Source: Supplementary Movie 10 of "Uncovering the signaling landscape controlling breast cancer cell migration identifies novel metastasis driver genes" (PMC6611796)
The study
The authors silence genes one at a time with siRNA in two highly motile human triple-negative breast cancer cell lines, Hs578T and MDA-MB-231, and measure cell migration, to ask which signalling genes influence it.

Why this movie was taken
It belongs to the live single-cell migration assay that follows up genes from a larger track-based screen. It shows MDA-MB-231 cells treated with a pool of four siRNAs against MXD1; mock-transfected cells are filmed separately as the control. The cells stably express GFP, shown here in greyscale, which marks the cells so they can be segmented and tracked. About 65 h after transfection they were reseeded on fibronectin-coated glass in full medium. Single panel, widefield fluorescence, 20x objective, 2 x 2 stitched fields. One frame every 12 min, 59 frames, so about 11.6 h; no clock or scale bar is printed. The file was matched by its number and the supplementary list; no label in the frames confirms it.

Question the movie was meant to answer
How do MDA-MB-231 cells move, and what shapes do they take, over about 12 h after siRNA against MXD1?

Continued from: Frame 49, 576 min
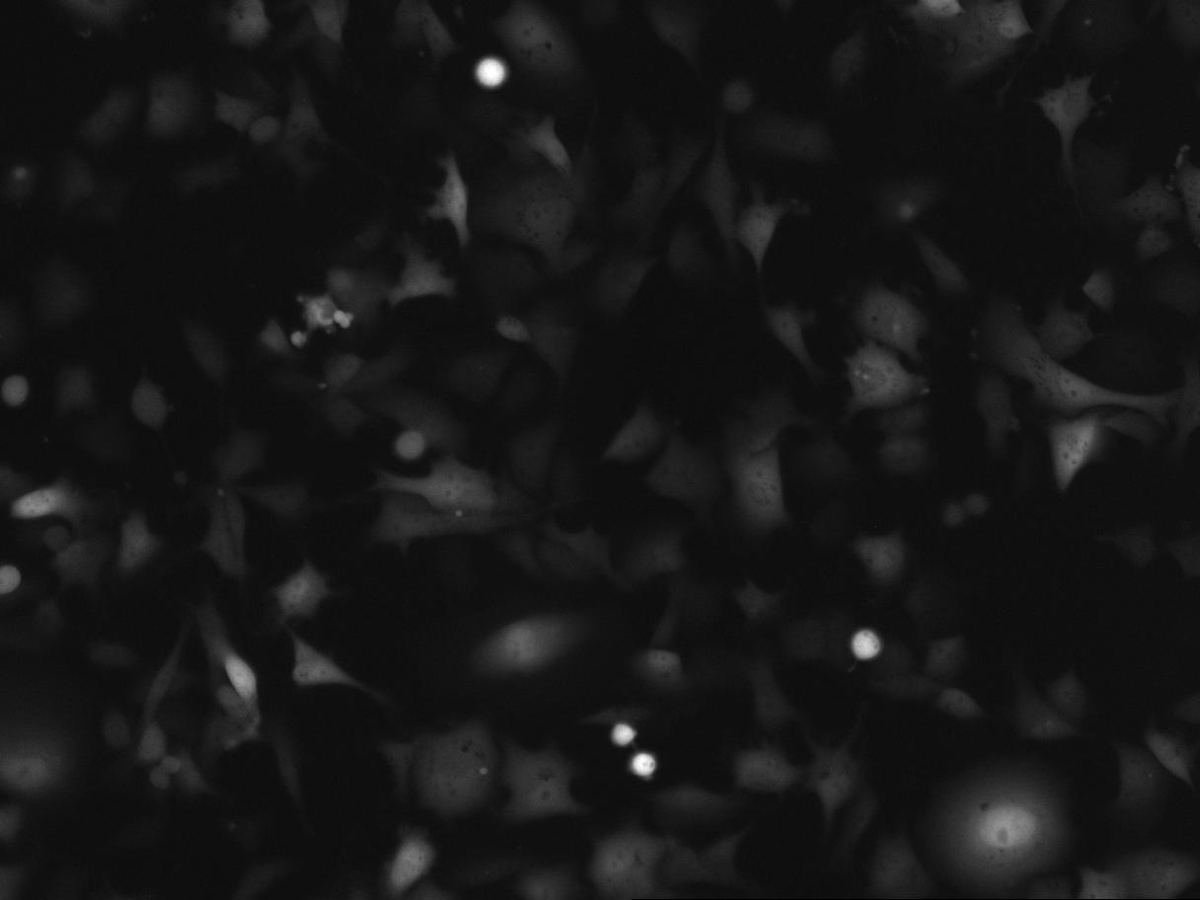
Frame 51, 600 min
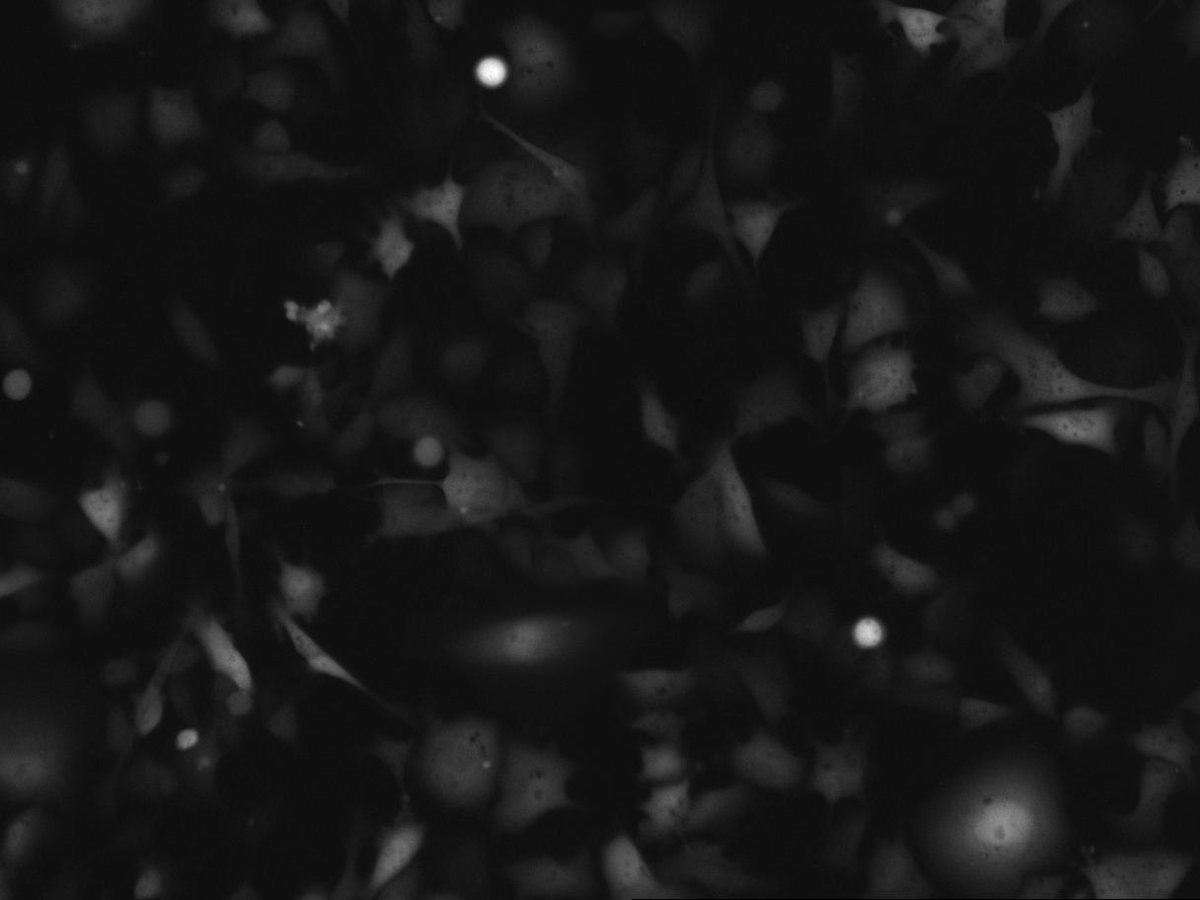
The two newborn daughters low in the centre are rebuilding adhesions, and not in step: by 588 min one has begun to spread while its sister is still bright and compact, and by 600 min both are dim, angular cells. GFP dims as each body thins. Entry into rounding continues elsewhere. An oval cell on the left becomes a sphere by 588 min, perhaps premitotic, and the bright spheres near the top and right of centre remain undivided, too early to call delayed. The dim daughters on the right still have not spread.

The upper-left blebber stretches into a long, armed body at 588 min, then contracts into a lobed clump by 600 min. Such extension needs a working cytoskeleton, so my renewed death reading is weaker again.

A bright cell at the left turns upright and moves about a cell length inward, then tapers at one end. The broad central cell draws one side into a thin process, probably a retracting edge held by its last adhesions. The bright right-hand triangle swings crosswise.

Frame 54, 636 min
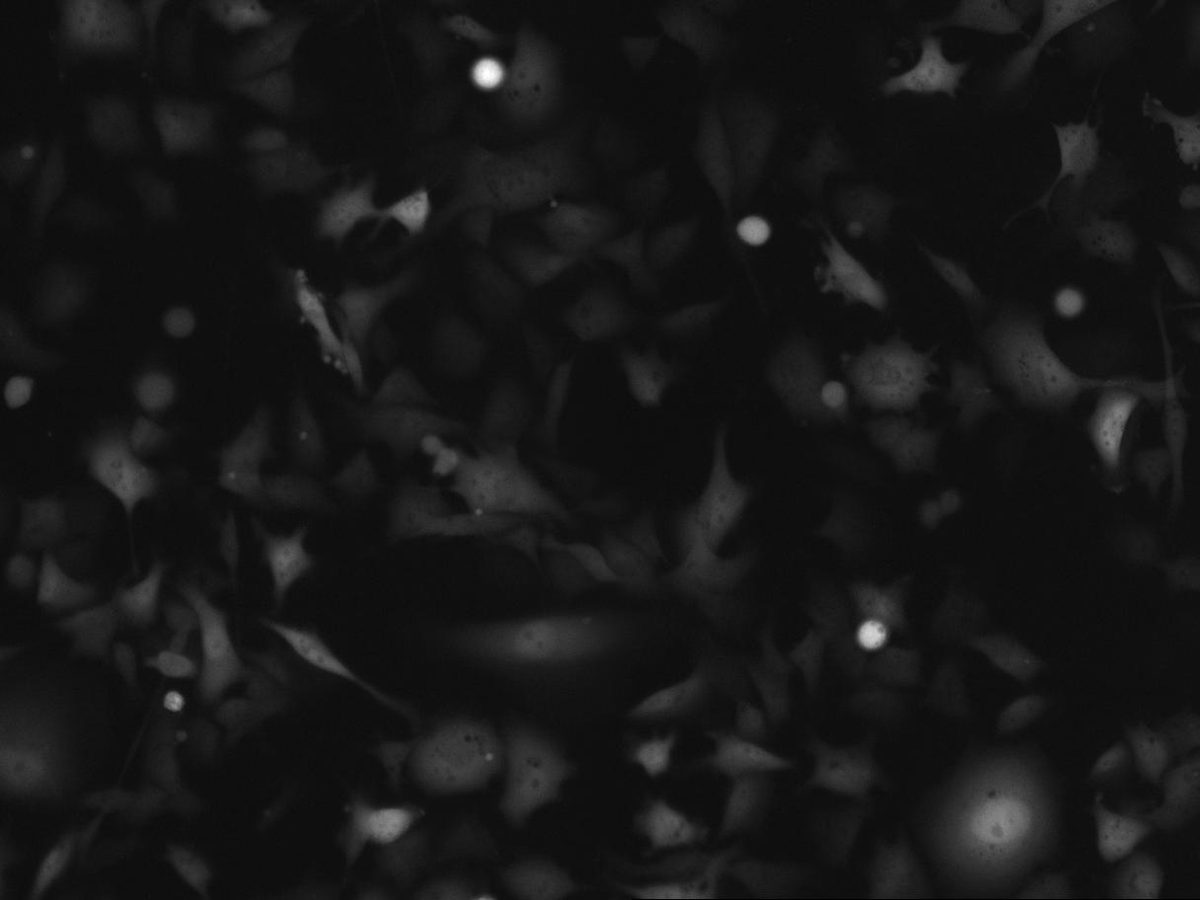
Several cells are losing their spread shape together, probably to enter mitosis. A polygon on the right becomes an oval by 612 min and a sphere by 624 min, a dim spindle at the left shortens progressively into a sphere by 636 min, and a triangular cell in the upper centre draws in its corners and rounds within the last 12 min. None has divided, so detachment is still possible. The sphere beside the broad central cell does divide by 612 min, about 48 min after rounding, but its small, lobed daughters have not spread by 636 min. The bright spheres near the top and right of centre remain single after about 84 and 60 min. A dim sphere in the upper centre, which had drifted undivided for about three hours, becomes pear-shaped at 624 min and is gone by 636 min without daughters, so not every rounding ends in division; detachment or death is likelier.

The broad central cell's side process thins until 624 min, then disappears with little body movement, supporting a retracting edge held by its last adhesions. The upper-left blebber becomes a row of knobs, compacts, then stretches into a long spindle with beads along its edge; such repeated extension favours a living cell with unstable cortex-membrane attachment.

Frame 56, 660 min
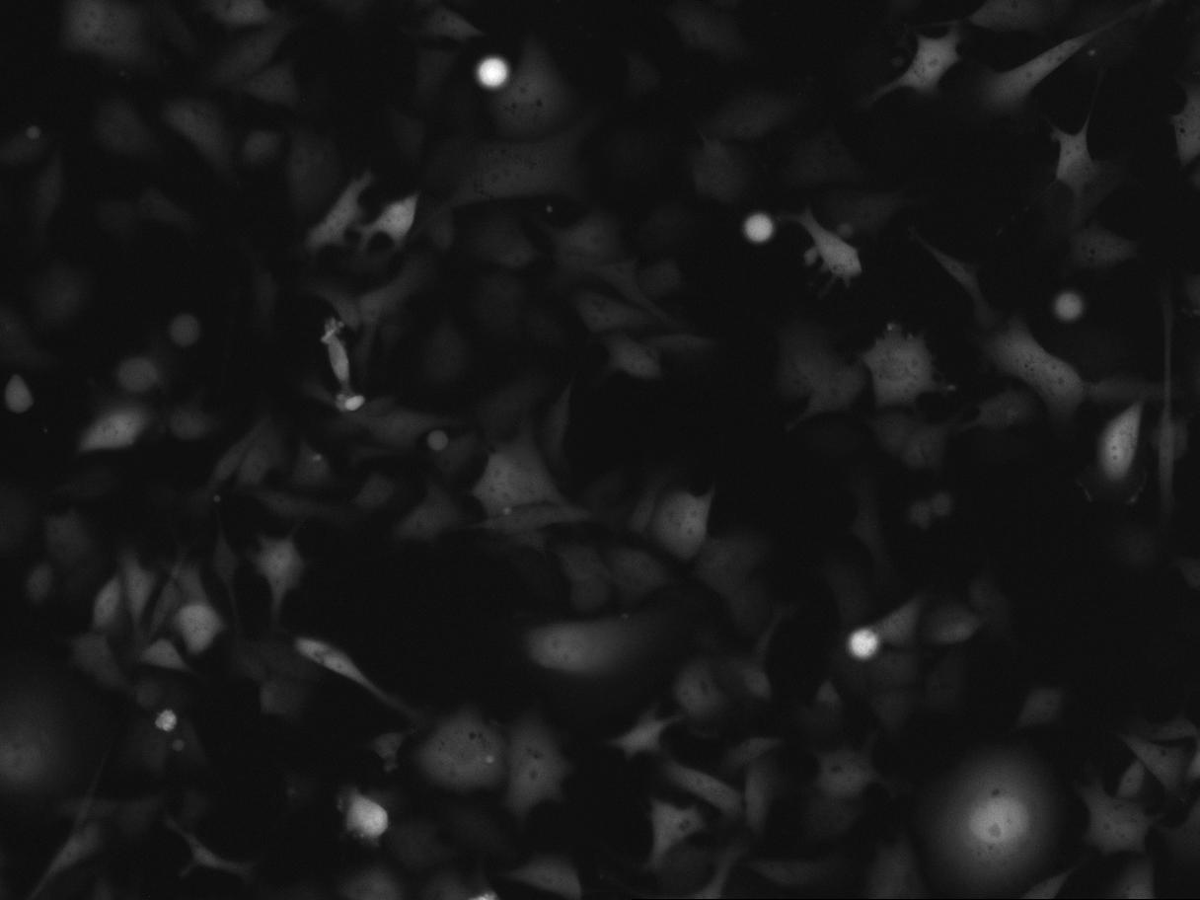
Rear release and contraction dominate this interval. A bright cell at the left loses its long tail by 648 min, and its body moves about half a cell length away from it while turning crosswise, so here detachment does yield a step. In the lower-left cluster a spindle tapers to a tail at 648 min and is a compact polygon by 660 min, probably myosin-driven retraction once the tail adhesions fail. The large oblong cell pulls in one end to become short and blunt, its familiar contraction cycle.

A bright cell near the lower edge balls up with a knobbly margin, perhaps premitotic. The spheres near the top, right of centre and at the right are still undivided; the one right of centre has now been round for about 84 min, longer than the sphere that divided earlier. Of the two presumed daughters beside the broad central cell only one stays round; its sister may have flattened. The upper-left blebber shortens into a thin rod with a bright terminal knob, so its instability continues.

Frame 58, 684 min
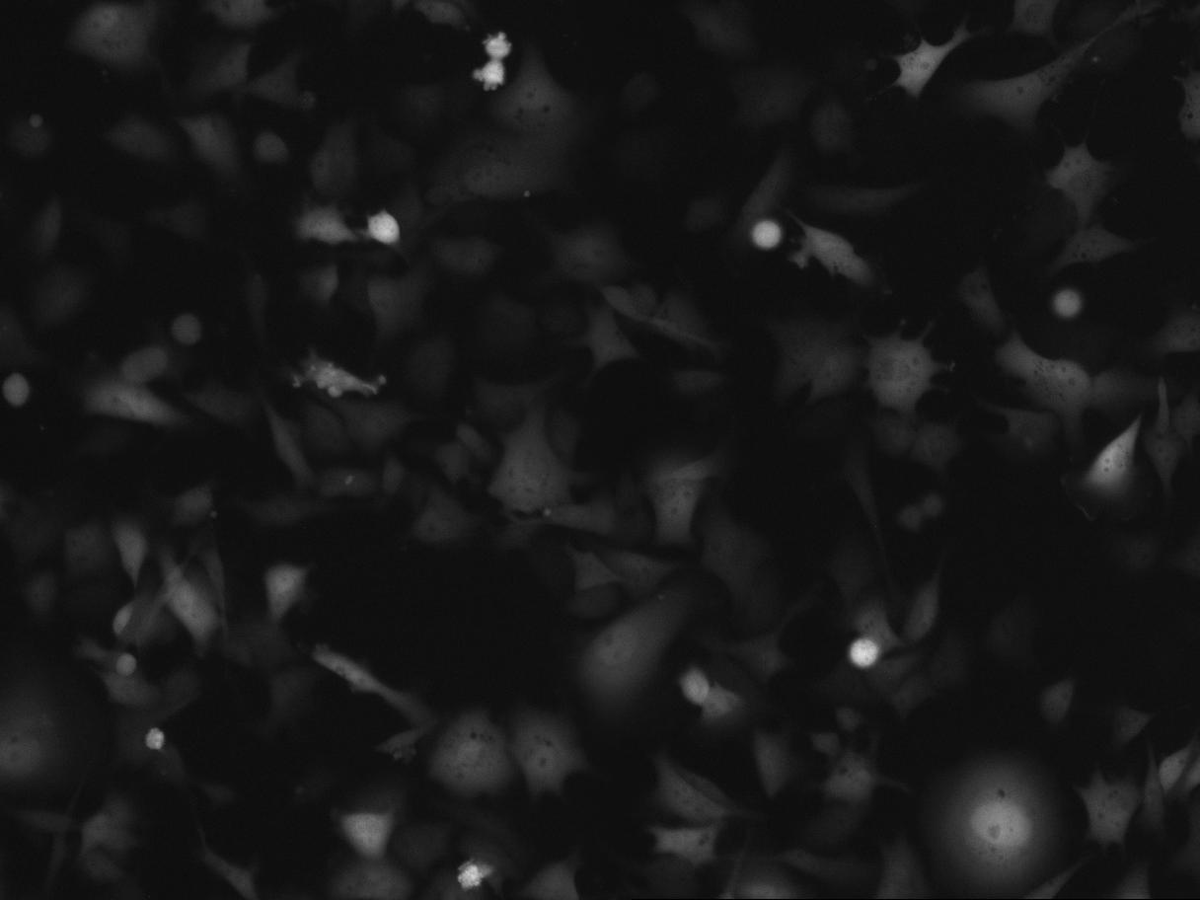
The slow mitosis near the top has finished: its sphere is single until 672 min and is two knobbly daughters by 684 min, roughly 130 min after rounding. Their surface probably reflects cortical blebbing as cytokinesis ends. The cell low in the centre took about an hour, so mitotic timing varies within this one culture, whatever MXD1 does. The sphere right of centre stays undivided after about 108 min, as do those in the upper centre and on the right.

The knobbly cell near the lower edge re-spreads by 672 min and is a compact polygon by 684 min, so my premitotic suggestion was wrong. A bright triangular cell in the upper left contracts into a rounded body instead, perhaps entering mitosis.

The upper-left blebber compacts, then extends almost crosswise, again showing an active cytoskeleton. The large oblong cell extends at one end, tilts and shifts that way, an actual step. A star-shaped cell on the left withdraws its tail progressively, consistent with rear adhesions failing under contraction.

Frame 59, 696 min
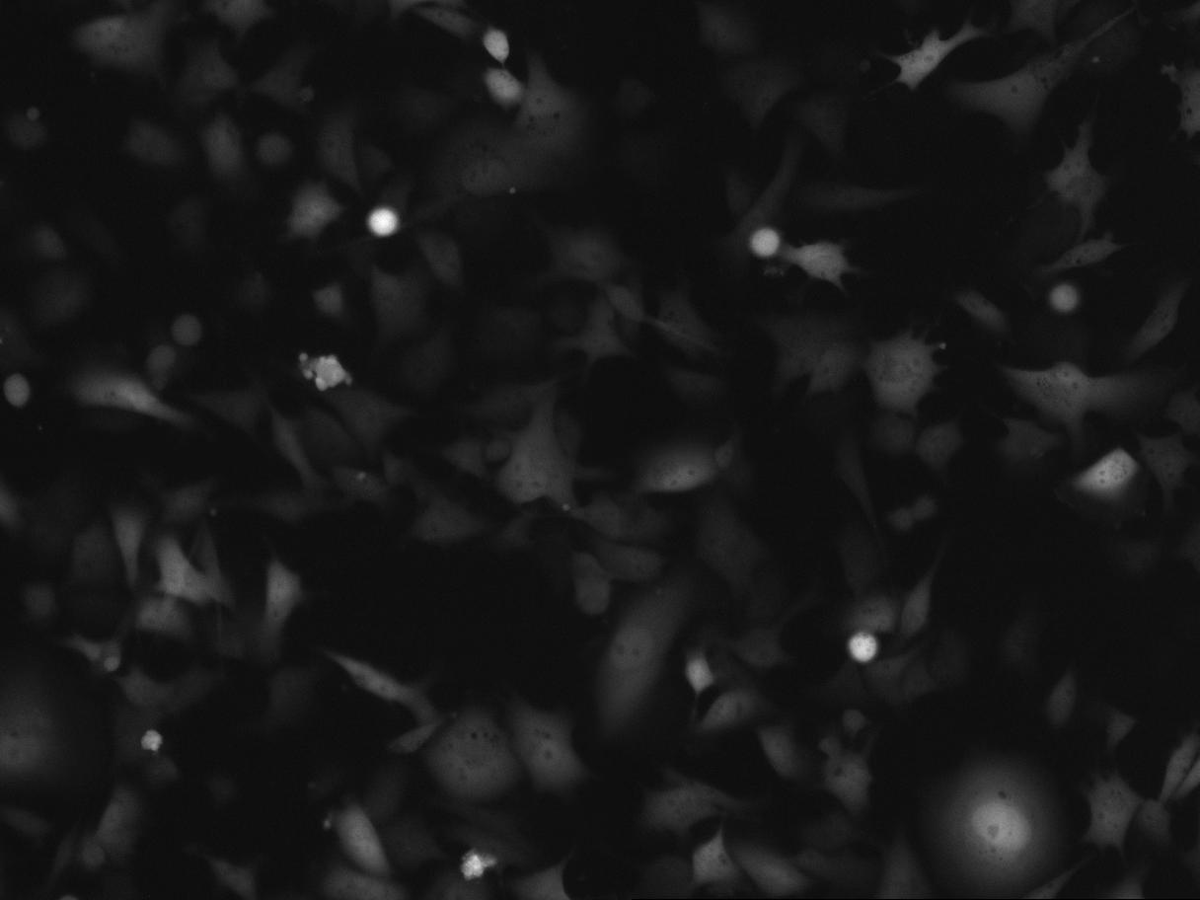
The daughters near the top are leaving mitosis: within 12 min their knobbly surfaces smooth into two ovals and one moves slightly away from its sister, probably as cortical blebbing subsides and re-adhesion begins. The rounded triangular cell in the upper left is now a smooth, brighter sphere, which strengthens the case for mitotic entry, though it has not divided. The older spheres in the upper centre, right of centre and on the right also end undivided, the second after about 120 min, so their outcome remains open.

Interphase cells keep remaking their shape. An upright central cell becomes a crosswise lens, the bright right-hand cell draws in its point, and the large oblong cell lengthens again. The upper-left blebber contracts into a lobed clump with small bodies beside it, leaving its fate unresolved. Over nearly 12 h, many cells have reshaped and repolarised more than they have travelled, but only the mock control could link this to MXD1 loss.

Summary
MDA-MB-231 cells on fibronectin migrate singly: actin-driven protrusion probably extends the front, integrin adhesions hold, and myosin contraction pulls in the rear. Throughout, cells remade their shape within tens of minutes and repolarised often, with no shared direction. Thin tails stretched, then vanished within about 12 min (276, 324, 516, 648 min). Release sometimes gave a step (648 min), but sometimes hardly moved the body (276, 516 min). Contacts between cells were brief (312–348 min).

Migration alternated with division. Cells lost their spread shape, became spheres and split (24, 108, 156, 192, 216–240, 288, 372, 552, 576, 612, 684 min). Rounding lasted from about 48 to 156 min. Daughters re-spread within 24 min to more than an hour and a half, and one pair stayed round from 552 min to the end. Some contractions reversed without division, notably in the large oblong cell. A few cells blebbed strongly; one sphere vanished without dividing (636 min). Several spheres were still undivided at 696 min.

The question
Partly answered. After siRNA treatment, these cells move individually by intermittent protrusion, contraction and rear release. Their shapes include spindles, triangles, polygons, stars, tailed teardrops and spheres. Tail loss by 324 min, repolarisation at 372–396 min and the step at 648 min show this best. Many cells reshape more than they travel. Coarse automatic tracking gave steps roughly a tenth smaller than in the mock movie, too little to interpret from one field each with crude tracking. The movie cannot show what MXD1 loss does: knockdown is not visible, and both the indirect transcriptional route and the file match are unverified here. Rounded, dividing cells would also need separating from migrating ones in any shape analysis.

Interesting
1. Mitotic rounding was long: in 13 cells followed from rounding to division the median was about 108 min, against about 54 min for 26 cells in the mock movie. One field each makes this a lead, not a result. MYC-related stress or slow spindle attachment could explain it; light also prolongs mitosis (PMC10620154), but the mock was filmed too. Test with labelled histone H2B, replicate fields, separate siRNAs and lower light.

2. The large oblong cell compacts around 240, 324–336, 468 and 552 min and re-extends each time. Followed continuously, after about two hours of reorienting it advances steadily, some three body lengths by the end, so repeated cycles add up to travel that single intervals hid. Test by tracking it with a myosin reporter, with and without ROCK inhibition.

3. One cell, followable throughout, blebs, sheds bodies and extends again from about 144 to 696 min while still moving. It may have weak cortex-membrane attachment or be dying slowly; I am unsure. Test with a caspase reporter, annexin V, and labelled actin and ezrin.

